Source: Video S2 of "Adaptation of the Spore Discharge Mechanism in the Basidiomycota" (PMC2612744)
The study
The authors use ultra-high-speed video microscopy and mathematical modelling to study how spores (ballistospores) are discharged in seven basidiomycete fungi, from yeasts to wood-decay fungi, and what sets the discharge distance. Discharge in these fungi involves a fluid droplet, called Buller's drop, that forms at the base of the spore.

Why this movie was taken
It is an example recording from one of the seven species, the cedar-apple rust Gymnosporangium juniperi-virginianae. Gelatinous telial horns were cut from galls collected on eastern red cedar and kept humid in Petri dishes; ballistospores form on the horn surface. No mutant, drug or fluorescent marker is described; this is a single greyscale view through an inverted compound microscope with a long-working-distance objective. Recorded at 60,000 frames per second (about 17 µs per frame if every recorded frame was kept, which is not stated). No clock or scale bar is visible; spores of this species average about 20 × 15 µm.

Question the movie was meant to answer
What happens to the spore and its fluid drop during discharge, and how fast?

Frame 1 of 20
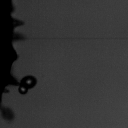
This rust is about to launch a basidiospore, and the spore is in its loaded state. In Gymnosporangium, teliospores in the wet gelatinous horn germinate into basidia, whose tapered sterigmata each carry one spore. Here the horn is the dark mass, and one ovoid spore sits at the tip of a pointed projection from it, almost certainly its sterigma. A nearly spherical Buller's drop bulges from the spore's base beside that attachment. Taking the spore as about 20 µm long, the drop is roughly 11 µm wide. Both look dark-rimmed with bright centres because they refract light like small lenses.

From work on other ballistospores, the drop forms as water vapour condenses on hygroscopic solutes, including mannitol and hexose sugars, secreted at the hilar appendix. A second film of fluid wets the adjacent spore face. When the two touch, they fuse, and surface tension pulls the drop rapidly onto the spore. The lost surface area supplies the energy, and the shift in mass carries the spore off its sterigma.

The drop is still rounded and distinct from the spore, so fusion has not visibly begun; the adaxial film cannot be resolved here. The recording tests whether drop movement and launch occur within tens of microseconds.

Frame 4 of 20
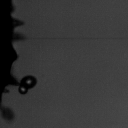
The loaded spore stays poised on its sterigma: neither the spore nor Buller's drop has visibly moved, swollen or changed shape over these three frame intervals, about 50 µs if every frame was kept. The drop is still round and meets the spore at the same sharp notch, so surface tension is holding it as a separate body and its surface energy has not yet been spent.

This stillness is expected, because in other ballistospores the drop grows by condensation over seconds, far too slowly to register here. Launch therefore probably depends on a threshold, the moment the drop's edge touches the fluid film on the spore face, rather than on a gradual build-up of motion. The spore also shows no preliminary tilt or creep away from the sterigma, so there is no sign yet of the attachment yielding before the drop fuses.

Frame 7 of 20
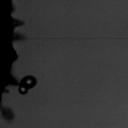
The spore is still loaded: through frame 7 it holds its position and tilt on the sterigma, and Buller's drop stays round and separate behind the same sharp notch. No fusion, drop spreading or detachment is visible, so the surface energy remains unspent about 100 µs into the recording, if every frame was kept.

The sterigma also shows no bending or recoil. That gives no support for a slow elastic loading of the stalk in this window, though turgor or wall tension inside it would not show in this view. The persistent calm fits a metastable arrangement in which drop and spore-face film, if both are in place, are still kept apart by a dry gap probably too narrow to resolve here. Any last growth of the drop toward that film would be far too small to see over such a short time.

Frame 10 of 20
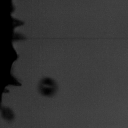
The rust has fired its spore. In frame 8 the spore and drop were fully loaded; by frame 9 they were one body moving off, displaced only about a third of a later flight step. Drop fusion, spreading and release therefore fit in about one frame interval, 17 µs, and at most two, 33 µs, if every frame was kept. Fusion itself is not resolved, but Buller's drop and its notch are gone. A single rounded body flies off and no drop stays behind, so the spore has probably carried the fluid with it.

Between frames 9 and 10 the spore travels nearly one spore length, about 19 µm, or 1.1 m/s. It heads away from the horn, roughly along the sterigma. This fits surface tension driving the drop over the spore, with the sterigma resisting until the fluid's momentum is shared and the attachment breaks. The smearing along the path reflects motion during exposure, so spin cannot be judged.

The sterigma is left pointed and in place, without visible recoil, which argues against a large elastic snap but not against stored turgor.

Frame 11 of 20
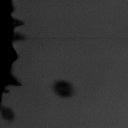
The spore is now coasting on the momentum it gained at launch. It travels another 18 µm or so away from the horn between frames 10 and 11, about 1.1 m/s if every frame was kept, with almost no change in course. The absence of any further gain in speed suggests that the surface-tension push ended at or before release. Air drag should already be slowing the spore; for a body this size I estimate a loss of about 2% of its speed per frame. This step is slightly shorter than the one before, in the direction drag predicts, but the smeared start of the flight makes one comparison weak. At that rate drag would stop it within roughly a millimetre.

The spore's outline changes from nearly round to a tilted oval, and its bright central band fades. Because the oval is angled to the flight path, motion blur alone does not explain it. The spore may be turning or its fluid coat still settling, though drift out of focus could contribute. No separate drop trails it, supporting carriage of the fluid with the spore. The sterigma stays pointed and still.

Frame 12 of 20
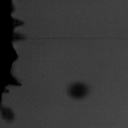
The spore keeps coasting but is now measurably slowing. It covers about 17 µm away from the horn, roughly 5% less than in the previous step, or 1.03 m/s if every frame was kept. Momentum and air drag now govern its flight. Gravity could alter its speed by less than 0.0002 m/s in one frame interval, so the slight slant of its path reflects launch direction, not falling.

The spore stays oval, but its long axis swings by roughly 35-40° to lie nearly along its path. Defocus should not swing an axis, so the spore is probably turning, although blur along the flight path could exaggerate this orientation and fluid still moving over it could contribute. The edge also softens as the bright centre disappears, which suggests drift out of focus, so the spore is probably moving along the viewing axis too and its true speed may be somewhat higher.

The spent sterigma stays still. A blurred rounded body at the horn's edge, possibly another spore, also stays put, so this launch has not visibly disturbed its surroundings.

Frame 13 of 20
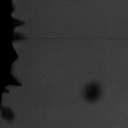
The spore is still coasting, and it now clearly appears to tumble as it slows. Between frames 12 and 13 it moves about 16.6 µm away from the horn on nearly the same line, or 1.0 m/s if every frame was kept. That is another 3-4% less than the previous step, so air drag is probably draining its momentum.

In frame 12 its outline was longer along the flight path; now its long axis lies steeply across it, turned by about 50° in the same sense as in the step before. Defocus softens the spore but should not swing its axis, and motion blur would stretch it along the path, so turning is the best explanation. Fluid shifting over the spore could still add to the change.

Spin would make sense because the drop fused at the spore's base, so its push was probably off-centre. A single blurred view cannot give the true rotation rate or axis. The spent sterigma remains still.

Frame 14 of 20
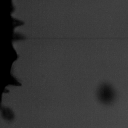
The spore is still coasting, slowing and apparently tumbling. It covers about 16 µm on nearly the same line, or 0.97 m/s if every frame was kept, and is now roughly 100 µm from the tip of its sterigma. Over the last three steps its speed has fallen by about 10%, or 3-4% per frame. Air drag is the likely cause, though this exceeds my simple estimate of 2% per frame. Extra resistance from air just set in motion might account for some of the difference, as might a spore lighter than I assumed.

The spore's long axis swings from leaning forward to leaning slightly back toward the horn. That continues the same apparent turning sense as the previous steps, strengthening the case for spin. The axis has turned by roughly 45° per frame since frame 11, which would mean about 7,000 turns per second, with the spore's ends moving at about 0.4 m/s. This is only a rough figure, because the outline is defocused, its two ends cannot be told apart, and residual fluid movement could still alter it. In air, spin of a body this size should decay over a few tenths of a millisecond, so little slowing is expected here.

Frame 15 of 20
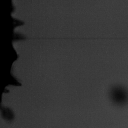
The spore is still coasting, and it has now put about 115 µm of air, nearly six of its own lengths, between itself and its sterigma. It covers roughly 15 µm on the same line, about 0.9 m/s if every frame was kept. This shorter step continues the slowing of the earlier ones, as accumulating drag would predict, but the spore is blurred and meets the edge of the view, so this one value is less certain.

Its long axis seems to lean a little further back toward the horn, which fits continued tumbling in the same sense, though the clipped outline makes this weak support.

This momentum probably serves to carry the spore clear of the still air beside the horn and into moving air. In this rust's life cycle, wind then carries basidiospores from cedar to apple. An exposed horn lets them fly farther than the narrow gaps between mushroom gills would allow, where spores must avoid hitting the opposite gill (PMC4141788). The spent sterigma remains unchanged.

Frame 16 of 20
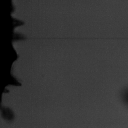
The spore is now leaving the field still in free flight, only about 120 µs after it left its sterigma if every frame was kept. Just its trailing side remains in view. That edge has moved roughly 15 µm farther from the horn, so the spore is still near 0.9 m/s. This is below the 1.1 m/s of its launch, in keeping with drag having taken a sizeable share of its speed. The edge alone cannot show further slowing during this step, because tumbling and defocus can shift it by a few micrometres. The clipped outline no longer says anything about spin.

Most of the spore's flight probably lies ahead: the slowing seen so far suggests a range of very roughly half a millimetre, and my drag estimate about a millimetre. Either is several times the distance covered here, so this movie cannot show where the spore stops. The spent sterigma and the rounded body by the horn stay put, so no second launch has followed.

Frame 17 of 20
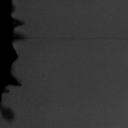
The spore has flown out of view, and the rust's launch site is quiet about 130–150 µs after release, if every frame was kept. The last visible sliver of the spore is gone. To clear the edge it had to move only another 9–10 µm or so, which sets a minimum of roughly 0.6 m/s. That fits continued coasting near 0.9 m/s, but cannot test drag.

The spore leaves no visible droplet along its path or on the sterigma tip, so fluid carriage remains the best reading, though a very thin residue would be missed.

A rough energy check is compatible with surface tension as the motor. An 11 µm drop of water-like fluid holds about 27 pJ of surface energy, while spore plus drop at the launch speed of 1.1 m/s carries about 2 pJ. Even if spreading freed only part of that energy and much went to viscosity and breaking the attachment, enough could remain without a sterigma spring. The sterigma stays still.

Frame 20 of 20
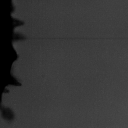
The launch site stays at rest over these last three frame intervals, and nothing visibly changes about 180–200 µs after release, if every frame was kept. The spent sterigma keeps its pointed shape. It neither bends back nor shrinks, and no bead of fluid wells up at its tip. In other basidiomycetes, cross-walls seal spore from sterigma before discharge, so the basidium does not burst. The intact, dry-looking tip fits that, but only weakly, because viscous cytoplasm might leak too little to see this soon.

The neighbouring projections and the rounded body by the horn also stay still, so this discharge triggered no other within view. That fits each spore firing on its own, when its own drop meets its own spore-face film.

In answer to the movie's question, drop and spore went from separate to airborne within about 17 µs, and at most 33 µs, and left at about 1.1 m/s. The drop's actual coalescence remains unresolved at this frame rate.

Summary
In this rust, each basidiospore is a surface-tension catapult on a sterigma projecting from the telial horn. Through frame 8 (about 120 µs if every frame was kept), the spore stayed loaded, with a drop about 11 µm wide bulging at its base, separate and motionless. From work on other ballistospores, launch begins when Buller's drop touches a fluid film on the spore face; the merger shifts the centre of mass and imparts the momentum that carries the spore off (PMC4624964). Here the spore was leaving its sterigma by frame 9, about 17 µs, and at most 33 µs, after its last loaded view.

By frame 10 (150 µs) it was free, with no separate drop visible. It coasted on a nearly straight line, apparently turning, and slowed: its steps shortened smoothly from about 18 µm (1.1 m/s, frames 10–11) to 16 µm (0.97 m/s, frames 13–14), a loss of 3–4% per frame that drag probably explains. By frame 15 it was about 115 µm from the sterigma, and by frame 17 it was out of view. The spent sterigma and neighbouring structures stayed still through frame 20 (317 µs). The measured slowing suggests a total range of very roughly half a millimetre; a simple drag estimate gives about 1 mm.

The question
The movie answers partly. It clearly shows that the spore and its drop start as two bodies (frames 1–8) and that a single body leaves (frames 9–10), with no droplet left on the sterigma or trailing behind. The spore therefore very probably carries its fluid away. Frames 9–11 give a launch speed near 1.1 m/s, using a 20 µm spore as the ruler and assuming every frame was kept. The out-of-plane speed is missing, so this is a minimum within that calibration.

Drop fusion and spreading, the driving step, are not resolved: they fit inside one to two frame intervals. The final distance lies outside the field.

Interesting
1. The spore did not fly along the line from drop centre to spore centre. In this projection its path ran roughly 60° from that line, closer to the sterigma's direction. The attachment may redirect the drop's momentum before breaking. Confidence: moderate for the angle, low for the cause. Test: two-view filming at higher frame rates across many spores.

2. The spore appeared to tumble, its long axis turning steadily by about 45° per frame in one sense (frames 11–14). Off-centre spreading of the fluid could impart spin, which might affect drag or landing orientation. Confidence: moderate for turning, low for its true rate, because defocus and moving fluid also alter outlines and the two ends look alike. Test: in-focus tracking of the spore's basal appendix.

3. The flying spore carried about 2 pJ, against about 27 pJ of surface energy in the drop, and the sterigma showed no later movement. Surface tension alone could suffice, with most energy unreleased or dissipated. Confidence: moderate; the spore hid the sterigma tip before launch, so brief recoil could be missed. Test: vary drop size with humidity and compare launch energies.

4. Slowing differs strongly between species. In the companion recording, an Armillaria spore loses about 16% of its speed in each 20 µs frame of its early flight, against 3–4% per 17 µs here. A larger spore with its fluid holds its momentum longer, which suits an exposed horn. Confidence: high for the contrast, moderate for size as the cause. Test: compare spores of different sizes within one species.

